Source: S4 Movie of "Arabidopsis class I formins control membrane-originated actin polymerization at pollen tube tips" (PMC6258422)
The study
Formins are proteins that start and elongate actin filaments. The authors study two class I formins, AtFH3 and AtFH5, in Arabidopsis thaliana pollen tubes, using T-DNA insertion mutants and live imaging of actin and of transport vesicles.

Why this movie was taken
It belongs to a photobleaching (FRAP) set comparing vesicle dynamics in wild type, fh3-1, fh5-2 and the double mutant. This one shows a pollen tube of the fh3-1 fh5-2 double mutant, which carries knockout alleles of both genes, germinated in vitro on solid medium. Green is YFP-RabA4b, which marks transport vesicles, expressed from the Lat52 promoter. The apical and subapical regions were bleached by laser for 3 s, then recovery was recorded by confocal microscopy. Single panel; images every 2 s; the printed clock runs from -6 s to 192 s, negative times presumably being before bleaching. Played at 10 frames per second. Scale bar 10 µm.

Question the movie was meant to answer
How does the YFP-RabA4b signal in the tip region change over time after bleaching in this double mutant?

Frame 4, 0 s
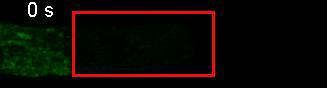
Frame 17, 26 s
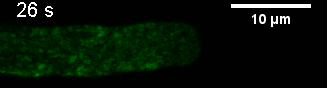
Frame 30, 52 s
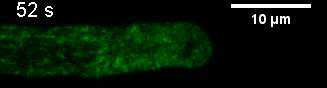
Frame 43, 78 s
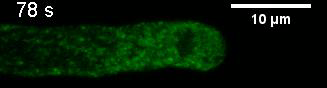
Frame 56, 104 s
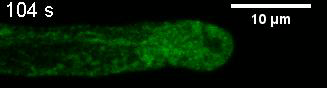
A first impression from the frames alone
The tube restarts as a wider dome and leaves a neck near where the old dome began. Before bleaching the front tapers. In the slow spell after the bleach the tip looks blunt, and from about 60-66 s the new dome is visibly wider than the tube just behind it. By eye, the stationary neck lies only about 3 µm behind where the tip stood at bleaching, near the base of the dome of that moment. The neck could therefore be a wall record of the pause: growth slowed, vesicles or soft wall accumulated over a broader area, and growth resumed wider. That fits known links between growth oscillation and tube diameter. It would mean the laser perturbs the process the FRAP assay measures. A dim edge makes early outlines uncertain, and the mutant may form such necks on its own: a later one forms from about 178 s.

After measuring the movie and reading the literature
One-sided notch in a bleached pollen tube
In one formin double-mutant pollen tube, growth slowed after the tip was bleached and then resumed slightly wider, leaving a shallow, mostly one-sided notch; none of three other bleached tubes had a notch at the same place, and whether the laser caused this one is untested.

A pollen tube extends only at its dome, so its flanks record the dome's past width and direction. The first reader proposed that this double-mutant tube paused after bleaching, resumed as a wider dome and left a neck marking the pause, so that the laser disturbs what FRAP measures. The decisive tests, a mock bleach and a wall outline, do not exist in this paper's movies; the cause stays untested.

The description holds in this one tube. A stationary minimum lies 2.1-2.7 µm behind the tip at bleaching. At 100-140 s it measures 5.43 µm, between 5.91 µm behind and 6.21 µm in front. The wall ahead matched the neck until 42 s and was wider from 50-74 s. Growth was slowest at about 8-30 s, 1.1-1.3 µm/min against a mean of 3.45, by two edge detectors. Two corrections: the notch is nearly all on the lower flank, at a bend, and the early bluntness is partly an edge effect seen in 4 of 4 bleached tubes.

The causal story is weaker. The future neck was already in a tapered dome before the laser fired, and older wall already had a narrower stretch, though shallower on its front side. A second slow spell at 80-100 s, with no bleach, left the widest bulge rather than a neck; width and speed did not correlate. Two events are few.

In 0 of 3 other bleached tubes does a neck sit at the predicted place; fh3-1 and fh5-2 have shallow ones 1.6-1.7 µm ahead of the bleach-time tip, WT none. Post-bleach slowing is robust to the edge detector in 1 of 4 tubes.

Some measurements go against an ordinary explanation. Two unbleached actin tubes undulate but grow more steadily (SD 0.46-0.48 against 0.58-1.12 µm/min), and the unbleached double mutant's width dips are shallower. Marker and imaging differ, and that tube's speed still fell to 1.29 µm/min.

The paper reports wider, slower and more curved double-mutant tubes on average; Fig 3D-E treats fluorescence only, and no neck or post-bleach growth was found. Width changes during growth cycles are known, as is swelling before regrowth in inhibited lily tubes.

I favour ordinary unsteady growth plus turning (about 60%). A laser-induced stall remains open (about 20%); a general rate-to-width link (15%) and a focal-plane effect (5%) make up the rest.

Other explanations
1. The laser stalls growth and the neck records the stall (about 20%). FOR: timing in this tube; steadier unbleached tubes; with relative edges fh5-2 is also slowest then (1.93 against 3.98 µm/min) and WT is slow (2.12 against 3.29). AGAINST: with a fixed threshold the dip shrinks in WT (2.69), fh3-1 (3.14) and fh5-2 (3.17), so it is robust in 1 of 4 tubes. The neck wall was already part of a tapered dome at -6 to -2 s (4.89 µm). 0 of 3 controls have a neck at the same place, though 2 of 3 have one within 2 µm ahead of the bleach-time tip.
2. Growth rate sets diameter, whatever starts the slowing (about 15%). FOR: widening begins as growth resumes at 40-50 s. AGAINST a simple form: two slow spells left opposite widths (neck about 3.2 µm behind the first tip position, widest bulge about 3.6 µm behind the second); width-speed correlation at lags of 1-4 µm is 0.0-0.19, measured mostly on wall in front of the neck. Two events are too few to reject it.
3. Tube leaves the focal plane, giving an apparent neck (about 5%). Not excluded by a single plane; a fixed vertical undulation would also be stationary.
4. Dim-edge artefact: rejected for the neck, which deepens when the signal is bright; partly true for early bluntness. The apparent jump across the bleach may arise because the clock omits the 3 s bleach (inference).

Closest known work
PMC3489839 (opened, passages): nearest opened. A model in which radial strain at the base of the dome alternates, citing Rojas et al. 2011 for swelling and narrowing of the apex during the growth cycle. Same: dome width varies with growth. Differs: model, no bleach or formin mutant.
PMC3192986 (Rojas et al. 2011, NOT opened): probably the closest experiment, known only through that citation.
PMC6258422 (opened): same movie; average width and curvature only.
PMC4107278 (opened, passages): transverse with longitudinal oscillations in tobacco tubes; no notch or bleach.
PMC5371762 (opened, one passage): lily tubes recovering from inhibition first swell and round up, then extend; a far stronger insult.
PMC5853864 (opened, passages): growth oscillation in Arabidopsis tubes.
PMC5293803 (opened, passages): review including FRAP in pollen tubes; no bleach-induced neck in the passages read.
Left as new: one bleached formin-mutant tube with a slow spell followed by a slightly wider dome; no new mechanism.

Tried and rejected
Drift: rejected. Dim edge: explains part of early bluntness, not the neck. Pause-to-width relation: none found (r 0.0-0.19), two opposite events. Post-bleach slowing in all genotypes: present with relative edges, robust to a fixed threshold in 1 of 4 tubes. Neck at the dome base in other FRAP tubes: 0 of 3. My first width script clipped the upper edge at row 20 and was replaced (a check by). Actin-movie speeds use an assumed 0.105 µm/px. Could not be run: mock bleach, wall outline, more double-mutant FRAP tubes. Two zoom attempts on Fig 3D: one crop hit the fh5-2 column, so the double-mutant stills were judged from a check.

